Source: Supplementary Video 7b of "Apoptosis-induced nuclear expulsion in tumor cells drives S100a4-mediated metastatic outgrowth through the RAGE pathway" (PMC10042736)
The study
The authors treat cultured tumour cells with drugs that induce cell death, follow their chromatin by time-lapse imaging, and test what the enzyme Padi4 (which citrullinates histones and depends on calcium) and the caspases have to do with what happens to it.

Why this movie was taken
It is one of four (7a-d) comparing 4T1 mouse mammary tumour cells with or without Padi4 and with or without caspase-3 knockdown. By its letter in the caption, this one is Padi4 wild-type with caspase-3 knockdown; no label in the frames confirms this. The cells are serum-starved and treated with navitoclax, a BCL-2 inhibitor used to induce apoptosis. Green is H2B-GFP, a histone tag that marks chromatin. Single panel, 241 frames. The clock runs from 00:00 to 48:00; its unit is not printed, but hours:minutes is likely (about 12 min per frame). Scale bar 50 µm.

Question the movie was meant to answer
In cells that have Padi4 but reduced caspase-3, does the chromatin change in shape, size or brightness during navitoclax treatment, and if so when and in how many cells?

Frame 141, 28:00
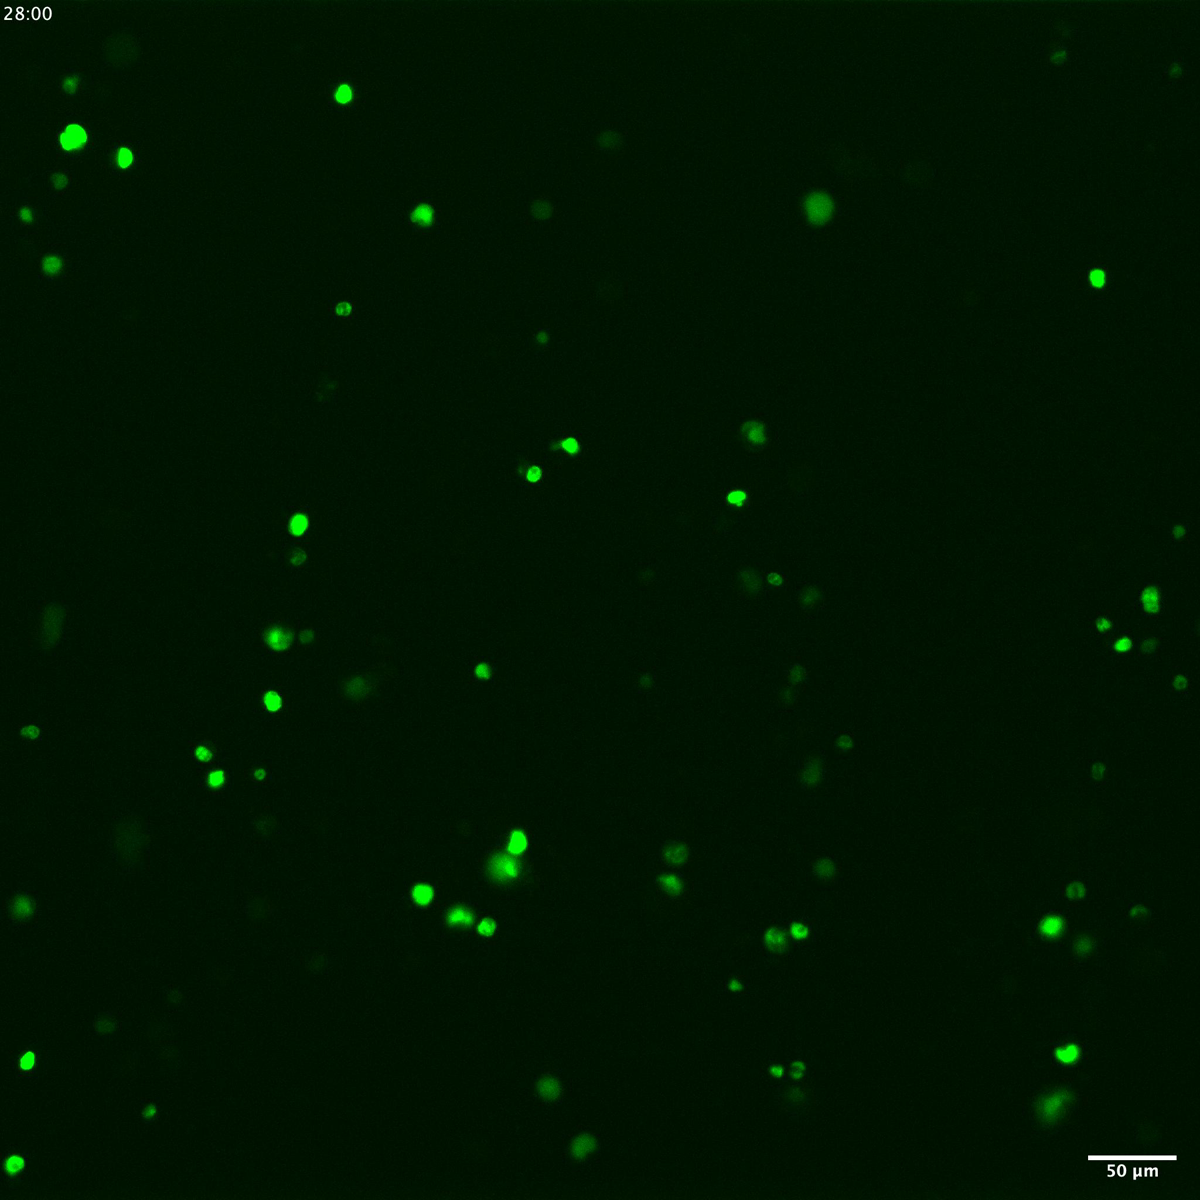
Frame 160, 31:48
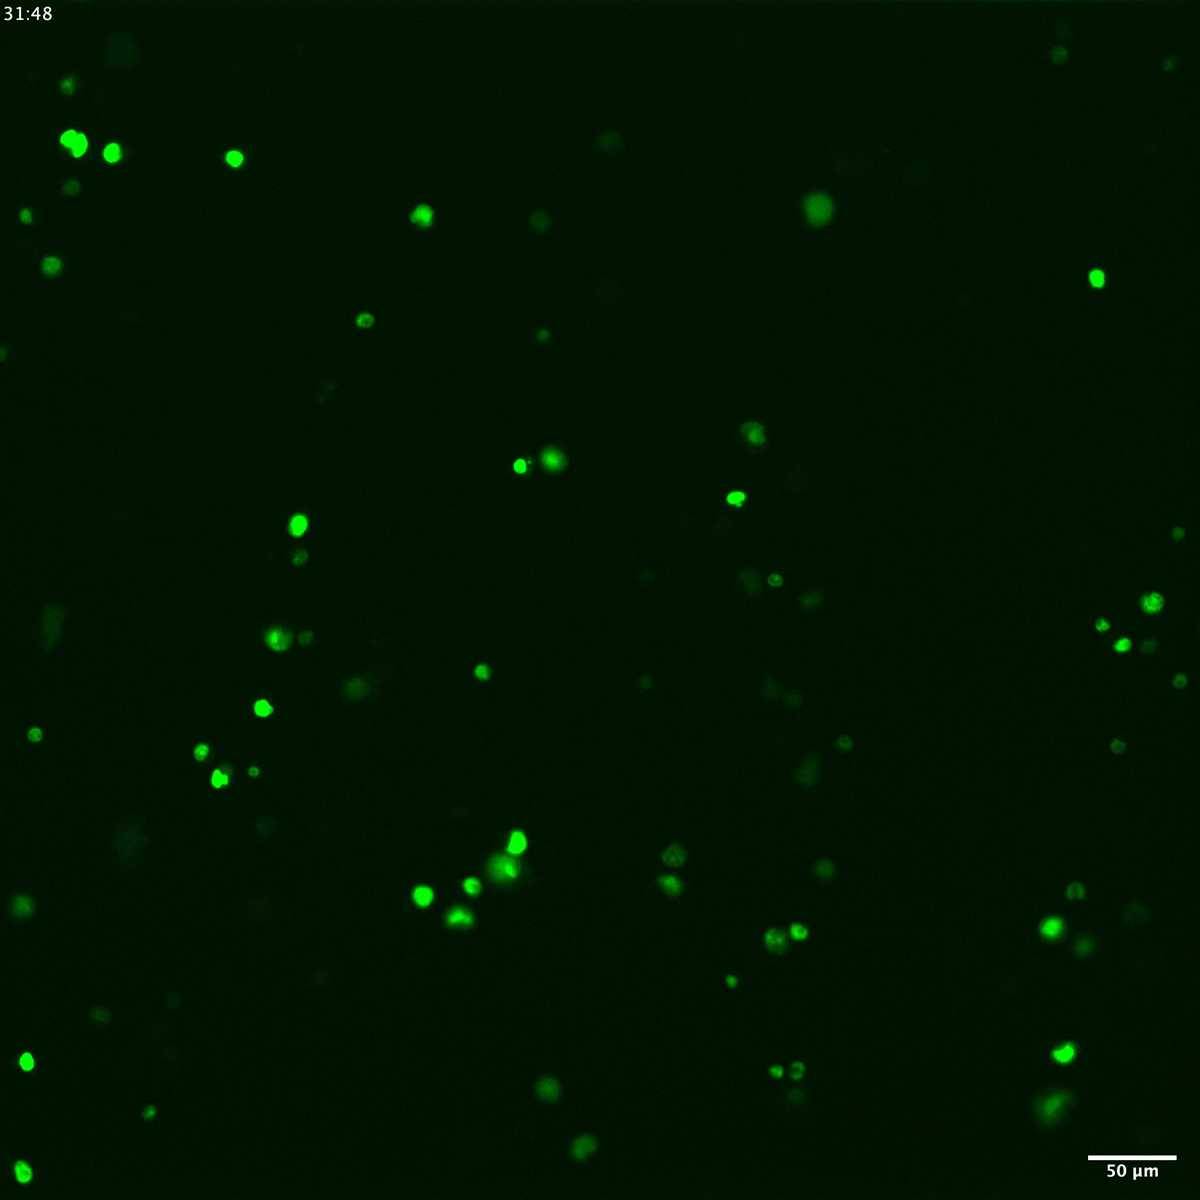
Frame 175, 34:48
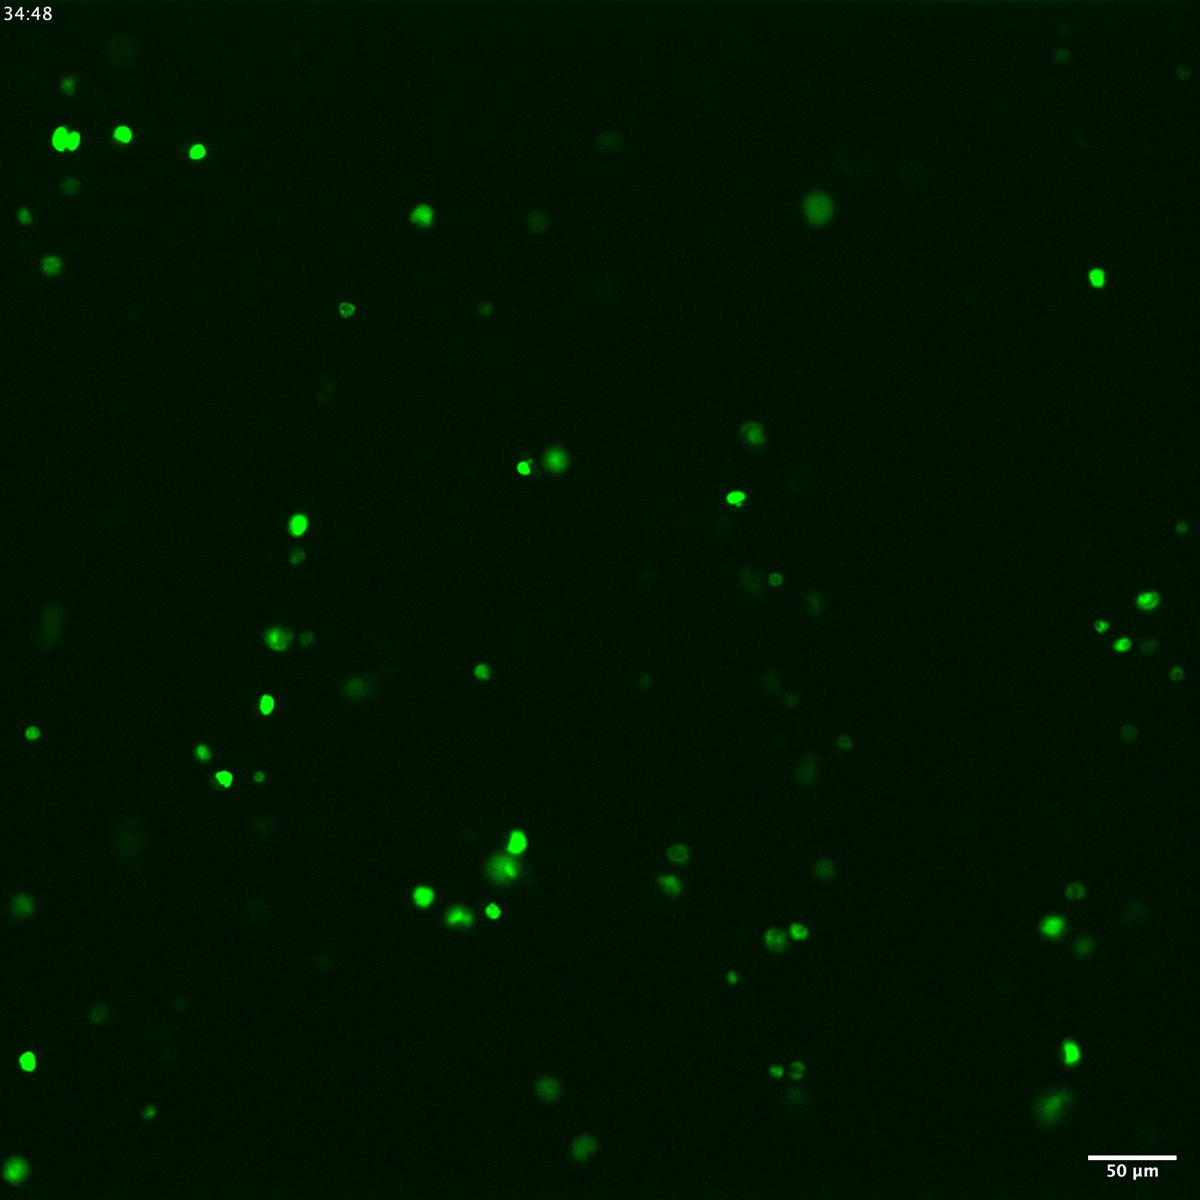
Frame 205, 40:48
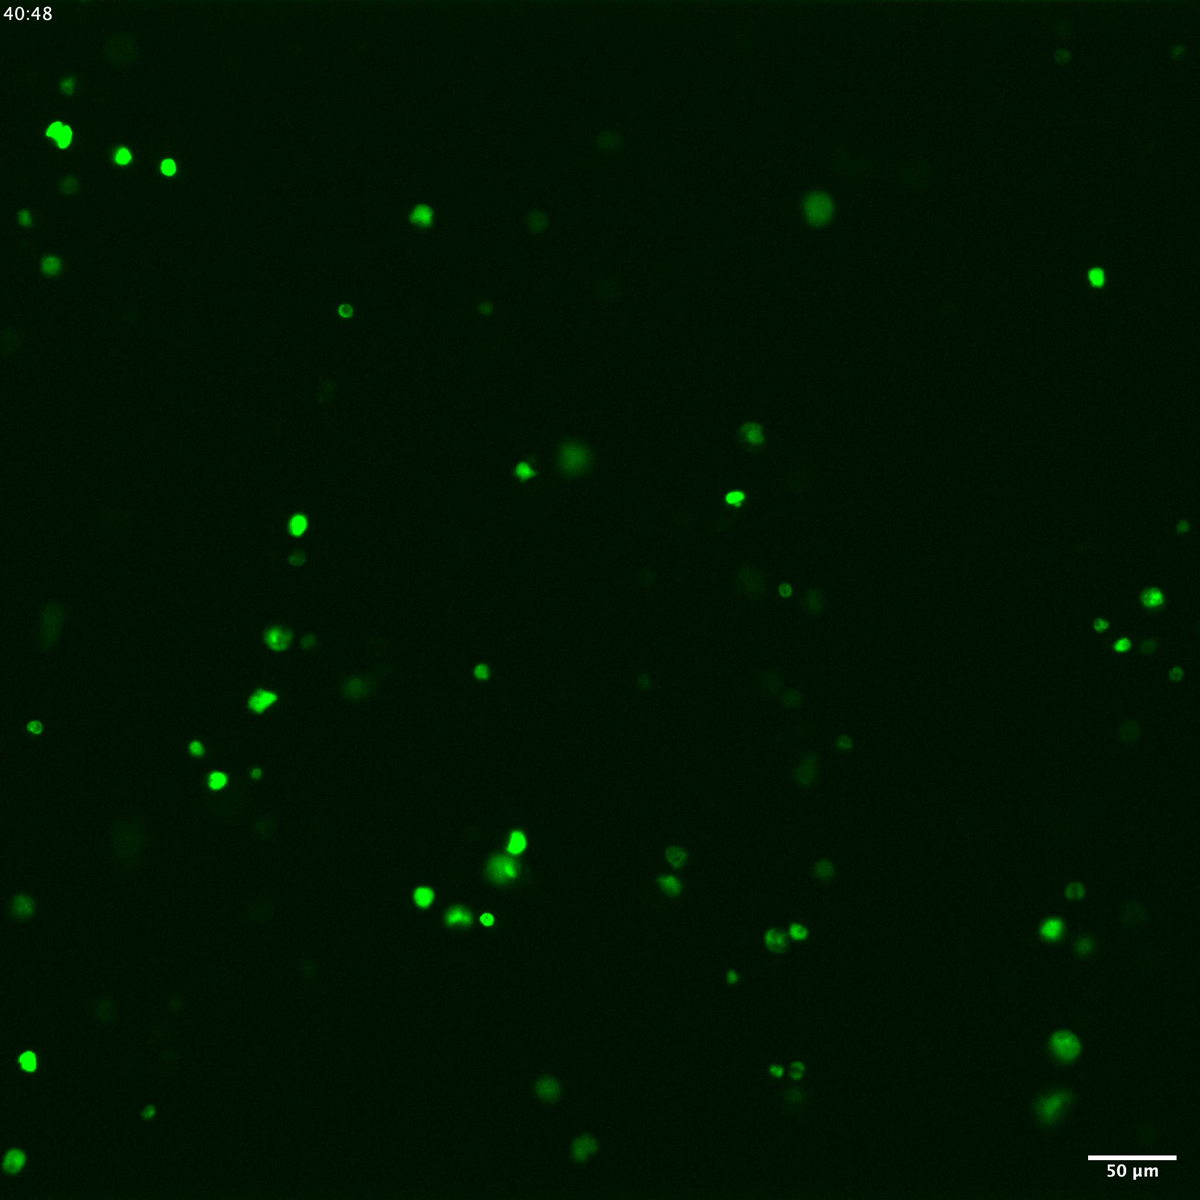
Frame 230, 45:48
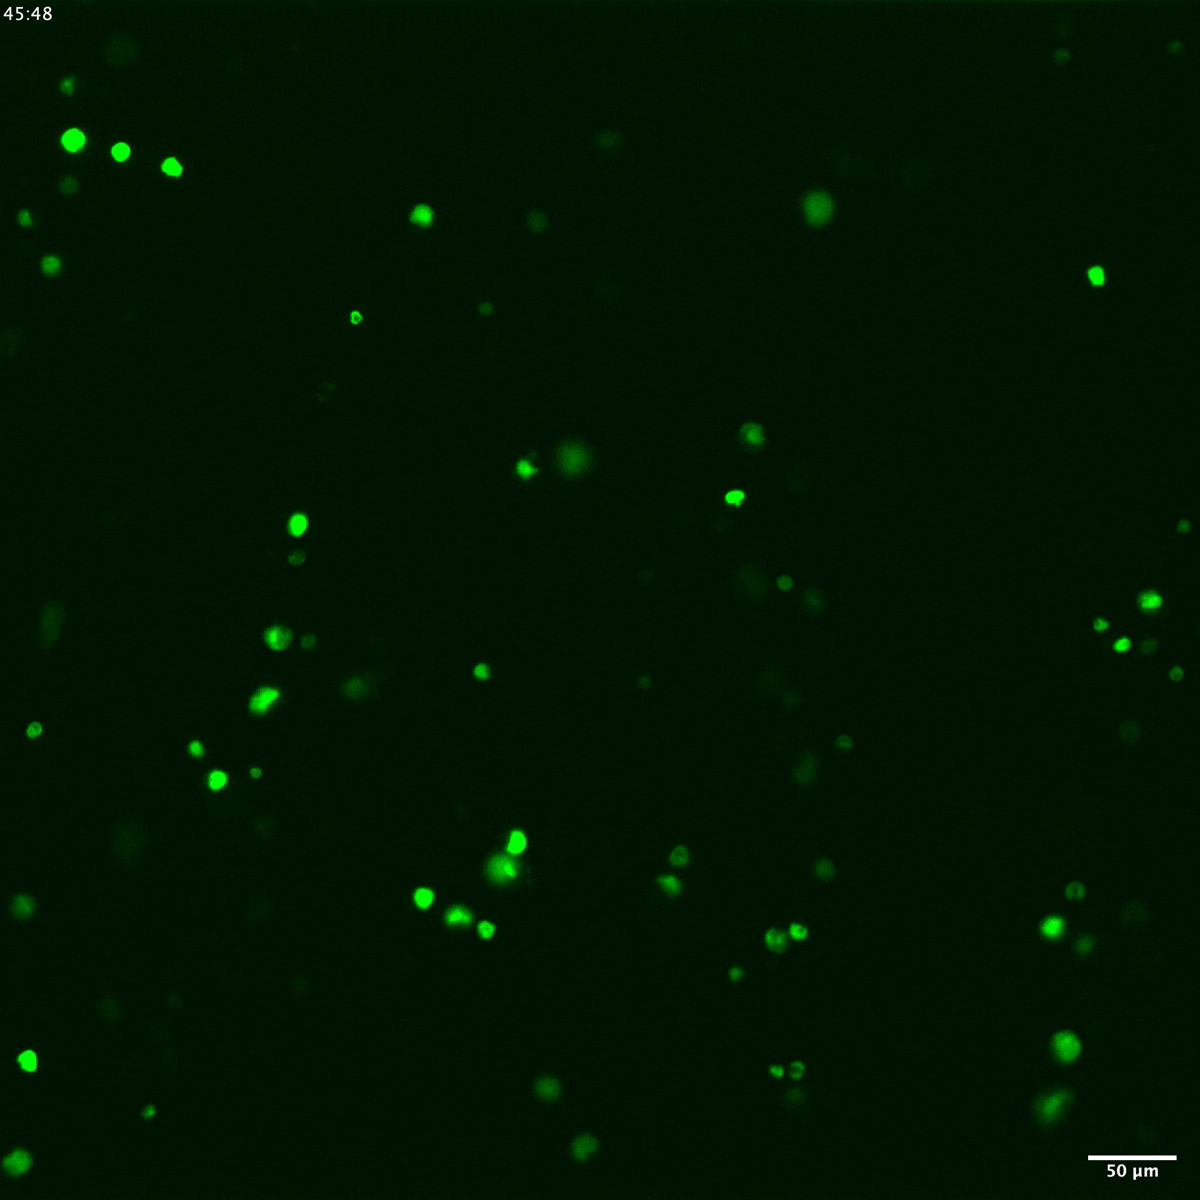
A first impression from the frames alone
Chromatin stays as a peripheral ring for many hours, then collapses to a solid dot: possibly a stalled apoptotic ring stage. Frames: this nucleus is a crescent next to its dead partner until about frame 103, moves away, looks ring-like from about frame 141 and is a clear hollow ring by frame 186. It keeps the ring until about 46:48, then closes into a solid body about 6 µm across. From 44:12 the peak more than doubles while the total signal barely changes (notes). Established: apoptotic nuclei can pass through peripheral ring condensation before breakdown and collapse, and later steps depend on executioner caspases and nucleases. Inference: low caspase-3 could let a cell enter the ring stage but delay collapse by hours. Alternatively, the ring is a donut-shaped nucleus in a live rounded cell that later turned or was squeezed. The order ring then dot is the reverse of the softening seen elsewhere.

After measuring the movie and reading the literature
Indented nucleus becomes ring-like, then condenses late
One small tumour-cell nucleus that began round and then looked like a crescent came to look hollow, on and off, for many hours and shrank to a bright solid spot in the last hour of the movie, but its shape history and similar nuclei in a companion movie suggest an oddly shaped nucleus that condensed late rather than a cell frozen in a stage of apoptosis.

This is one nucleus, followed as a dot for only six frames. The tests that would settle its cause (depth, lamin, viability, a caspase reporter) cannot be run here.

The late change is probably real. A small nucleus in the upper left, whose neighbour beads and fades early, becomes a round, bright, solid body about 6 µm across by about 47:00. Fixed-threshold area falls from 218 to 168 pixels without loss of total signal. Two measurements temper this: half-maximum area was as small at frames 42 and 74, when the nucleus was a crescent that later widened, and total signal had varied as much before. The doubling of the peak from 44:12 is not measurable; it rises 1.37-fold, then clips.

The ring is less simple than described. The nucleus starts round, is a tumbling crescent at about frames 25-103, then lobed. From about 145 a closed hole is detected in 17% rising to 43% of frames. A single plane through an indented or doughnut-shaped nucleus would give that; so could a hollow shell drifting in focus.

Companion nuclei tilt the balance. One in this movie is a closed ring for hours and then opens into a crescent; another goes from solid to ring. Of 13 other top-ranked ring tracks in the two knockdown movies (7b and 7d), none ended as a small bright dot, by eye. Crescents are visible at the start in all four arms, not counted. I therefore favour an indented nucleus that condensed late, at about 55%.

A stalled apoptotic ring, about 20%, has real support: smooth rings filled the top tracks of both knockdown arms, against 0 of 6 and at most 1 of 5 in the two controls. But automatic counts show no knockdown excess, and control nuclei are far more often irregular or fragmented, leaving few intact ones to compare. Rings in 7a look beaded, resembling the peripheral stage that lasts minutes in H2B-GFP HeLa cells; the focal nucleus never beads. Knockdown in this cell is unknown.

In the passages and figures opened, the source paper pools chromatin area and percent expulsion and does not mention this sequence. Doughnut-shaped nuclei are known from many cell lines, and dependence of apoptotic nuclear events on caspase-3 is established. What is left as new is one time order in one nucleus, so interest is low. Frame 1 is a copy of the last frame and should be dropped from any analysis.

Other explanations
1. Stalled apoptotic ring under low caspase-3, about 20%. Needed test (ring lifetime in proven dying cells, with and without caspase-3) cannot be run. For: smooth rings fill the top tracks of both knockdown arms (7 of 7 in 7b, 6 of 6 in 7d) but 0 of 6 in 7a and at most 1 of 5 in 7c (by eye); this one ends as a dot. Against: 0 of those 13 others become dots, though several last about 24-34 h (y673 x1177 in 7b, y349 x843 in 7d); one reopens; the automatic count shows no knockdown excess (7/66 7a, 7/77 7b, 11/64 7c, 6/90 7d). Confounded: low-solidity objects at 30-90 are 30% and 43% in 7a and 7c against 4% and 5% in 7b and 7d, so controls have few intact nuclei.
2. Other late death, or an engulfed body or vacuole that indented the nucleus and was lost, about 15%. For: crescent around something, off-centre hole. Against: nothing in the images shows it; no cytoplasm or membrane channel.
3. Mainly optical (focus, or ring turned edge-on), about 10%. For: hole intermittent; small half-maximum area also at frames 42 and 74. Against: at the end the outline is round, threshold area is the smallest after frame 25 and brightness clips. Background stays 18-20 and most neighbours are stationary, so drift and background scaling do not explain it.

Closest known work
Nearest: PMC10822581 (opened, passages): toroidal nuclei, doughnut-shaped with a void holding cytosol, seen in 80% of screened cell lines. Same: smooth ring nucleus in cultured cells. Differs: static images, no drug, no late condensation; condensed apoptotic DNA is one of its error sources. Left as new: only the time order in one nucleus (crescent, intermittent ring, dot).
PMC4807926 (opened, passages): H2B-GFP HeLa in apoptosis. Same: label, peripheral condensation. Differs: discontinuous peripheral layer, stages 5-20 min apart, other cell and drug.
PMC2713420 (opened, passages): apoptotic nuclear events depend on caspase-3; MCF-7 cells lacking it still die in another way. Same: low caspase-3. Differs: no ring lifetime.
Other search hits were not opened and are not used as evidence.

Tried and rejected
Automatic ring counts per arm show no knockdown excess, but mix beaded rings (7a, 7c) and smooth ones (7b, 7d), so they are not a lifetime test. The detector is incomplete: it scores a closed hole in only 17-43% of ring-phase frames of the focal nucleus, gives y900 x602 (7d) just 10% at 210-239, and finds none in the saturated nuclei it should not be trusted on. Automatic collapse search mostly returned fragmenting or edge-cut nuclei and swaps, and did not recover the focal collapse as one track, so its zero elsewhere counts little; the 0 of 13 rests on eye. A 7d nucleus (y905 x551) that looks hollow at frame 22 and is compact by about 36-45 was considered as a fast ring-to-dot: rejected, because the detector finds no closed hole in it and the tracker crosses another cell at 26-33. Back-tracing other small dots was ambiguous. Motility as proof of life rejected: a weakly attached body can jiggle passively (inference).

